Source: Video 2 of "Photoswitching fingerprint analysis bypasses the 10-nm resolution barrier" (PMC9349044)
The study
The authors use DNA origami carrying fluorophores or docking strands at set spacings (18, 9, 6 or 3 nm) to study how spacing affects fluorescence blinking and single-molecule localization, comparing dSTORM with DNA-PAINT.

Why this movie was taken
It is one of five DNA-PAINT movies (a reference with one docking strand, then four strands at 18, 9, 6 or 3 nm). This one shows the 18-nm origami. There are no cells: rectangular origami are fixed to a biotin-neutravidin coated coverslip. Imager strands carrying the dye Cy3B (5 nM in solution) bind transiently to the docking strands; a bound strand appears as a bright spot on a dark background. Single greyscale panel, total internal reflection illumination, 561 nm excitation. Recorded at 100 ms per frame for 30 min (18,000 frames according to the methods); the file has 6,000 frames. No clock in the frames shown. Scale bar 2 µm (white, bottom right).

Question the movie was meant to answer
How do the fluorescent spots on origami with this docking-strand spacing blink over the recording?

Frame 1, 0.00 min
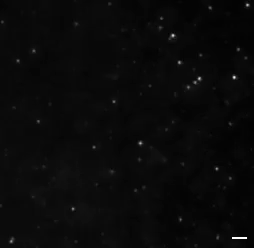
Each rectangular DNA origami, held to the coverslip by biotin and neutravidin, presents four single-stranded docking sites 18 nm apart. Cy3B-labelled imager strands diffuse through the solution above, pair with a docking strand over a few bases, stay briefly, then melt off. While bound, an imager holds its dye still within the thin evanescent excitation layer and gives a spot; free imagers move too fast to register as more than haze. Blinking here should therefore follow hybridization: imager concentration and the number of free docking strands set how often a site lights, and duplex stability sets for how long. In dSTORM, by contrast, permanently attached dyes only nanometres apart can exchange energy and alter each other's switching. The movie asks how four sites at 18 nm blink when dyes come and go.

In this frame, a few dozen imagers appear bound, as separate spots across a dark field; origami without an imager are invisible. All four sites of one origami fall within a single diffraction-limited spot, so the row of three neighbours about a micrometre apart must be different origami. The brightest spots may carry two or more imagers, and the faint ones probably bound for only part of the exposure, but one frame cannot establish either.

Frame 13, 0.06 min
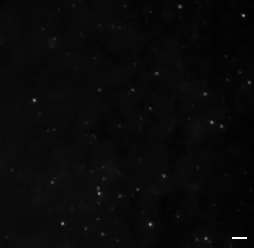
The imagers have turned over almost completely: the bright spots of the first frame are dark, including all three in the neighbouring row, and a different few dozen have lit at new places. A rigid shift of the field would have kept the row's pattern, so different origami now carry imagers. Duplexes probably melted and released their Cy3B, although bleaching while bound would look the same. Fresh imagers from solution then paired elsewhere, keeping the bound number roughly steady, as expected when arrivals balance departures.

Bound periods must mostly be shorter than the gap between these distinct images, whose true duration is uncertain; no intermediate stage is resolved. Known DNA-PAINT association rates (around 10⁶ per molar per second) would leave each site free for minutes at 5 nM, and an origami with four independent sites dark for tens of seconds. That could explain why hardly any site appears lit twice here. Any effect of the 18-nm spacing cannot be judged without the other constructs.

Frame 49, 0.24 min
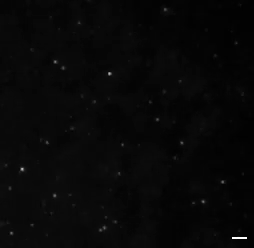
The imagers keep exchanging at a steady state. In each distinct image over this interval a different few dozen Cy3B strands are bound, and I can follow no bright spot from one image to the next. The number bound shows no clear trend, as expected when free imagers in solution replace those that melt off or bleach.

The diffuse glow between spots, however, has faded by nearly a fifth since the first image. Because binding did not fall with it, loss of free imagers is an unlikely cause; bleaching of dye adsorbed near the coverslip or out of focus is likelier, though nothing here identifies the source.

Bound periods look short against the sampling gap, nominally a few seconds. In other origami work Cy3B imagers stayed about a third of a second (PMC11399092), which would fit. Combined with the dark times estimated earlier, that would leave only about one origami in a hundred lit at once; this is a rough guess.

I see no clear return to an earlier site, so these frames alone cannot separate docking-strand binding from imagers sticking briefly to the coverslip. Repeated visits to the same places would favour origami.

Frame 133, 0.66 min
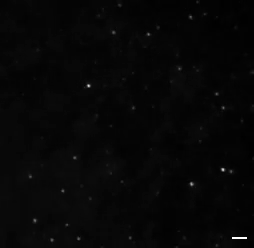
Imagers keep exchanging at the same rate. Each distinct image again shows a few dozen bound Cy3B strands, nearly all at new places, with no clear fall in number, so solution imagers must be replacing those that melt off or bleach. The glow between spots is by now about a third below its starting level, still without a matching loss of binding.

Two positions break the pattern. A bright spot left of centre at 0.24 min is still lit, more faintly, at exactly the same place at 0.31 min, so one imager probably stayed for a few nominal seconds. A modest spot at the field's centre is lit at 0.31 and 0.38 min but fully dark in an image between. That is better explained by two visits to the same origami, on any of its four sites, than by one unbroken stay, although a bound dye passing through a dark state would look the same. Chance overlap of different origami, or a sticky patch, remains possible, so this only weakly favours docking.

The touching pairs at 0.31 and 0.59 min lie roughly half a micrometre apart, so they are neighbouring origami; sites 18 nm apart would merge.

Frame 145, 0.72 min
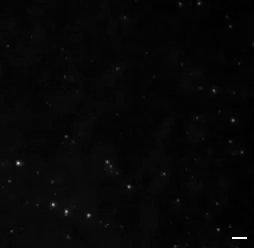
Imagers have exchanged fully once more. The bright spots of the previous image have gone dark, including the close pair about a micrometre apart, and roughly as many Cy3B strands are bound elsewhere. I find no site clearly lit in both images. At the guessed one origami in a hundred lit, even a single repeat between two images would often be missing, so this neither supports nor excludes docking. Only one new distinct image falls in this interval, so binding and release are not resolved.

Several imagers now lie close together: three in a loose chain below the field's centre, and a bright one toward the lower left with a dimmer neighbour about 0.4 µm away. These are probably separate origami, too far apart to be 18-nm sites. With about fifty imagers bound at random over this area, a pair or two this close is expected by chance, so there is no sign that one binding event promotes another.

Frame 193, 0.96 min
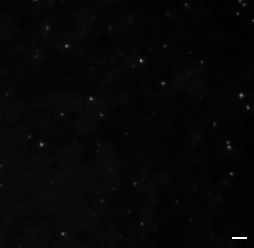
Imagers keep turning over with no memory from one image to the next, and the number bound in a small area rises and falls by chance. In the lower-left region, the bright imagers of the previous image are gone by 0.76 min. Around twenty are bound there at 0.88 min, including a loose row about 6 µm long, and about a dozen, mostly faint, by 0.96 min. Independent arrivals and departures averaging about fifteen would vary by about four between samples, so this needs no local change in docking strands or imager supply. Elsewhere many imagers remain bound, which argues against general loss of sites.

One modest spot in the lower right, lit at 0.72 min, has a near match at 0.96 min, dark between. The two lie about 0.2 µm apart, so this could be a return to the same origami after slight drift, or a neighbour lighting by chance. The pair near the right edge, about 0.65 µm apart, must be separate origami.

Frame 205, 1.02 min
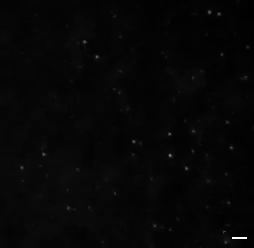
The imagers have exchanged again. The bright Cy3B strands bound at 0.96 min are dark, including the close pair near the right edge, and about fifty are bound elsewhere. The imager supply and free docking strands therefore still support binding at the same rate, with no sign of depletion. Only one new distinct image falls in this interval, so the order of melting and pairing stays hidden.

The nearest match to an earlier site is an imager about 0.3 µm from the lower member of that pair. It is probably on a different origami, since 18-nm sites could not produce such a displacement. With fifty random positions in each image over roughly 1,100 µm², a match this close is expected about every second comparison. The same reasoning weakens the possible return I noted at 0.96 min. Repeated docking at one origami is still unproven; it would need coincidence well below this distance, recurring over many images.

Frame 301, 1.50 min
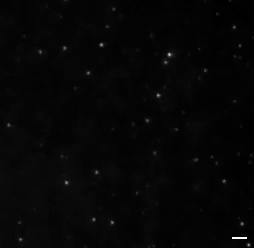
Cy3B imagers keep binding and leaving at a steady rate, and no origami stays lit long enough to be followed. Each distinct image shows a largely new set of bound imagers. By 1.50 min, roughly fifty are bound again, as at 1.02 min. The central region nearly empties at 1.42 min, then holds several bright imagers at 1.50 min. Because these are new positions and the lull does not last, independent arrivals explain it better than lost docking strands.

Two near-repeats, at 1.10 and 1.18 min and at 1.26 and 1.34 min, each differ by about 0.3 µm, so they are probably neighbouring origami; chance predicts about this many.

The brightest spot now has a neighbour about 1.1 µm away, clearly another origami. My opening suggestion that bright spots carry several imagers looks less likely: if about 1% of origami are lit, a second imager would join fewer than one in a hundred. Brightness more probably reflects how much of the exposure an imager stayed bound, plus uneven illumination.

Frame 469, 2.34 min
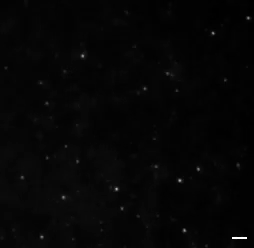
Imager exchange continues at the starting rate: free Cy3B strands keep replacing those that melt off or bleach, with no sustained loss of binding. Spots look weaker at 1.92 and 2.20 min, but bright ones are back at 2.06 and 2.34 min, so this is fluctuation. A group of about ten imagers near the upper left at 1.78 min has largely gone by 1.92 min, as independent events would. The glow between spots has fallen to a little over half its first level and is levelling off.

A small minority of spots now prove long-lived. One toward the upper right is lit at 2.20 min, stays lit in every image to 2.34 min and brightens meanwhile, about nine nominal seconds at one place. Another left of centre stays lit from before 1.78 min to just after 1.92 min. Both far exceed the expected sub-second duplex. Either several imagers docked in quick succession on one origami, or an imager stuck to the coverslip; the movie cannot tell which.

Faint spots remain the majority, which revises my last note: with half-second duplexes and 100 ms exposures, about two-thirds of spots should come from imagers bound throughout. Partial exposure alone therefore explains this poorly; shorter binding, uneven illumination or dye blinking may contribute.

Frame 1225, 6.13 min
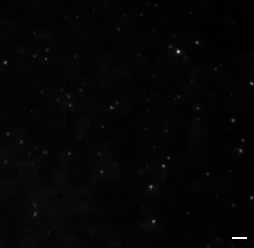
Cy3B imagers are still exchanging close to the starting rate, and a few places are visited again. Roughly fifty are bound at 6.13 min, many faint, much as at the start, so neither usable docking strands nor imager supply has visibly run down. Each intermediate image shows a largely new set.

Three positions recur to within about 0.1 µm: a lower-left spot at 2.34 and 4.24 min, and two near the lower centre at 2.98 and 6.13 min. The lower-left position is dark in all images between. One of the lower-centre pair was also lit several times between 2.75 and 2.98 min, then little until 6.13 min. These fit imagers re-docking on fixed origami and imply little drift, although persistent sticky patches remain possible. Which of an origami's four sites was used cannot be told.

Over the interval as a whole, though, a lit place is lit again in any later image only about four times in ten thousand beyond chance. My guess of one origami in a hundred lit predicts about one in a hundred, so it is far too high. Either the sites are very many and seldom visited, or many spots are imagers sticking briefly to the coverslip.

The bright touching pair at 4.24 min, about 0.4 µm apart, is two origami.

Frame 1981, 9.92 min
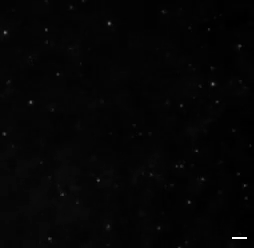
Cy3B imagers are still binding and leaving near the starting rate; averaged over neighbouring images the number bound is only about 5% lower, too little to call a loss. Roughly fifty are bound at 9.92 min, many faintly, and each distinct image shows a largely new set. The region left of centre holds one clear imager at 6.76 min, refills by 7.39 min, stays active through 9.29 min, and has only faint ones now. Recovery from the first lull argues for chance arrivals over lost sites.

I find no repeat within 0.1 µm among the clearest spots. Two positions left of centre recur to within about 0.2 µm, one at 7.39 and 8.65 min and one at 8.02 and 9.29 min, and chance predicts about one pair that close. Re-docking is therefore still rare, as the sparse repeats at 6.13 min already suggested.

Sustained blinking fits imager exchange, which sidesteps the permanent dye loss that limits dSTORM. Any effect of 18-nm spacing still needs the other constructs.

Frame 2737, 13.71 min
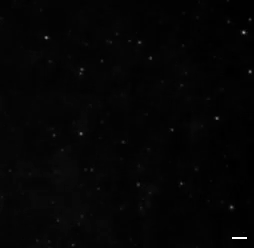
Binding has begun to run down. Cy3B imagers keep pairing and leaving throughout the field, but averaged over the images around 13.71 min the number bound is about 15% below the start, more than chance scatter of single images can produce in such an average. The clear spots are as bright as before, which argues against lost focus or weaker excitation. In other DNA-PAINT work without oxygen scavengers, reactive oxygen made by excited dyes gradually destroys docking strands, and a fresh area regains the original rate because the imager supply is intact (PMC6321339). Docking-strand damage is therefore the likeliest cause, although lost origami or fewer free imagers would look the same here.

The loss is hidden in single images by fluctuation. Clear spots are sparse at 13.08 min and recover by 13.71 min; an upper-central area almost empty at 9.92 min holds about a dozen imagers at 10.55 min, and a knot of five or six faint ones at 12.44 min is gone in the next image.

One possible re-docking, at 12.44 and 13.08 min, differs by about 0.25 µm, which chance could supply. No bright spot persists throughout, which argues against permanently stuck dye, though brief sticking remains possible.

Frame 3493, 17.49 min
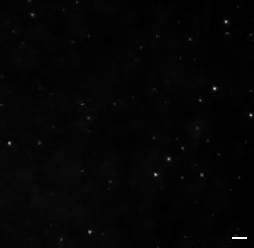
Cy3B imagers are still binding and leaving, but the number bound has slipped to about four-fifths of its starting level, averaged over the images around 17.49 min. Clear spots keep their brightness, so fewer binding events are happening rather than dimmer ones. Gradual damage to docking strands probably explains this best, though the movie does not report it directly. The area right of centre holds only a handful of clear imagers at 14.97 min and more now, while the lower left has thinned; such local changes are about the spread independent arrivals would give.

Two clear positions recur to within roughly 0.1 to 0.2 µm. One at the right edge is lit at 13.71 and 16.86 min and once, more faintly, near 14.8 min, with dark stretches between. Three visits make a fixed origami, or a sticky patch, likelier than chance overlap. The other, near the bottom of the field left of centre, is lit at 16.86 and 17.49 min and dark in every image between, so two separate visits are likelier than one long stay. The match across three nominal minutes fits little drift.

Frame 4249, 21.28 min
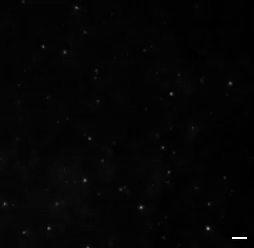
Cy3B imagers are still exchanging on the surface, each distinct image showing a largely new set, while the number bound continues to fall: averaged over the images around 21.28 min it is about a quarter below the start. Clear spots remain as bright as before, and the fall is shared by all parts of the field, so neither lost focus nor one damaged patch explains it. Progressive loss of docking strands is the likeliest cause.

Superimposed on that trend are chance swings. Bright imagers at 19.39 and 20.02 min are followed by only moderate ones at 20.65 min, when the lower-left and central region holds just a few clear spots; about a dozen are bound there by 21.28 min, so this lull is probably chance. Scatter of about seven in a count of fifty is why single images hide the slow loss. Four sites per origami also give redundancy: one damaged strand would lower an origami's blinking rate without silencing it.

A lower-right position lit at 20.02 min is matched within about 0.2 µm at 21.28 min and dark between, a possible re-docking that chance could also supply. The touching pair below the centre, about 0.65 µm apart, must be two origami.

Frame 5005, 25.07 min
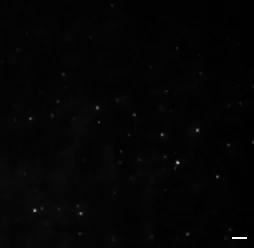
Cy3B imagers are still pairing and leaving, but only about two-thirds as many are bound as at the start, averaged over the images around 25.07 min. The supply is unlikely to be the limit: 5 nM is about three imagers per cubic micrometre, so solution 100 µm deep over this field would hold some 300,000, and diffusion would bring more. Bleaching of bound dye can hardly exhaust that, which points instead to fewer usable docking strands, although imagers lost by sticking to the chamber walls cannot be excluded.

The central region falls to two or three clear imagers at 22.55 min and refills by 23.18 min. The upper field holds about a dozen at 24.44 min and mostly faint ones now, so local lulls still come and go within the slow decline.

The tightest repeat I find among the clearer spots, at 23.81 and 25.07 min, is about 0.2 µm apart, which chance could supply. Most lit places are not visited again, which argues against a few very sticky patches producing most of the spots.

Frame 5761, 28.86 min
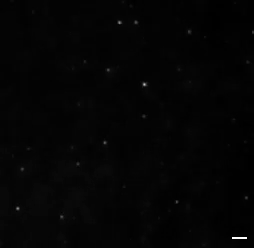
Cy3B imagers are still pairing and leaving near the nominal end of the recording, but binding is clearly reduced: every image sampled from 25.70 min on shows fewer bound imagers than any early one, averaging about 60% of the starting number. Single-image scatter cannot explain a deficit that persists this long. Clear spots have not dimmed, so the loss is of binding events, most probably because docking strands have been damaged. On top of this, the area right of centre drops from about a dozen clear imagers at 28.23 min to two or three now, a chance lull like those that refilled earlier.

One position supports re-docking better than most: the moderate spot at the lower right at 25.07 min coincides within about 0.05 µm with the brightest spot at 25.70 min and is dark in every image between. A fresh imager on the same origami is therefore likelier than one stay of half a minute. Chance alone would rarely give so tight a match between two images, but many pairs of images were compared, and brief sticking at the same patch cannot be excluded. The site used is unresolved, and any effect of the 18-nm spacing still needs the other constructs.

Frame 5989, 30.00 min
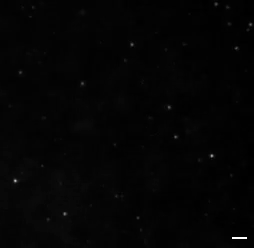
Cy3B imagers keep pairing and leaving to the end of the recording, but at only about 60% of the starting number bound. A few dozen are bound at 30.00 min, about twenty clearly. The imager supply is large and the clear spots are no dimmer, so progressive loss of usable docking strands is the likeliest explanation; lost origami or a fall in free imagers would give the same picture. The lower-left region holds several clear imagers at 29.43 min, only two or three at 29.62 min and about eight at 29.81 min, another chance lull.

No bright imager stays from one of these images to the next. The closest match, two modest spots toward the lower left at 29.24 and 29.81 min, is about 0.2 µm apart, and chance predicts one or two such pairs.

At 18 nm, then, origami blink sparsely and mostly briefly, with no burst at the start, and the blinking thins slowly over half an hour. Exchange of imagers at independent sites that are gradually lost would predict this. Whether closer spacing changes it needs the other constructs.

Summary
Each origami holds four docking strands 18 nm apart. Cy3B imagers from solution pair with a strand, shine while held in the evanescent layer, then go dark by melting off or bleaching. All four sites share one diffraction-limited spot.

At 0.00 min a few dozen imagers were bound. By 0.06 min nearly all had been replaced at new places, and this turnover continued to 30.00 min (nominal times). The glow between spots fell by nearly half in the first two minutes without a matching loss of binding. The number bound held near its starting level for about 8 min, then fell steadily: about 15% lower at 13.71 min, a quarter at 21.28 min and 40% at the end. Clear spots did not dim. Local lulls, such as the central one at 1.42 min, refilled, as independent arrivals would predict.

Only about 1% of spots were still lit three nominal seconds later, but a few lasted about ten seconds (around 1.8 and 2.3 min). Some positions recurred (0.31 and 0.38 min; 2.34 and 4.24 min; 25.07 and 25.70 min), suggesting re-docking on fixed origami or at sticky patches.

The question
The movie answers this partly. Across the field, origami blink sparsely and mostly briefly: different spots are lit at 0.00, 0.72, 2.34, 17.49 and 30.00 min, with no burst at the start and a slow decline to about 60%. That fits imager exchange at independent sites that are gradually lost.

The companion DNA-PAINT movies decline too: by the end the reference with one strand is at about 63%, 9 nm at 54%, 6 nm at 45% and 3 nm at 56%. The reference shows that several strands in close proximity are not needed for the loss. The reference starts with about half as many bound imagers as the 18-nm sample, but origami density is unknown, so rates per origami cannot be compared.

The blinking of an individual origami was not resolved. Sampled images are nominally seconds apart, so short on-times cannot be measured, and the four sites cannot be told apart.

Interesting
1. Binding runs down by 40% in 30 nominal minutes. I am confident of the fall, less of its cause. In other origami work without oxygen scavengers, dye-generated reactive oxygen cut active docking sites from about ten to six, while fresh areas kept the original rate (PMC6321339). Test: move to an unlit area at the end, and repeat with scavenger and at higher laser power.

2. Bound imagers differ widely in brightness, and many are faint. Short binding, uneven illumination, dye dark states or surface sticking could contribute. I am confident of the spread, unsure of the cause; file compression may distort faint spots. Test: compare intensity with dwell time and position, and image origami lacking docking strands.

3. Repeats are much rarer than expected. A lit place is lit again, half a minute or more later, only about five times in ten thousand images beyond chance, against one in a hundred from typical kinetics. Either sites are very many and seldom visited, or many spots are imagers sticking to the coverslip. A few positions lit up 14 to 20 times in 600 images. Test: label every origami with a second dye, then score binding at those positions and elsewhere.

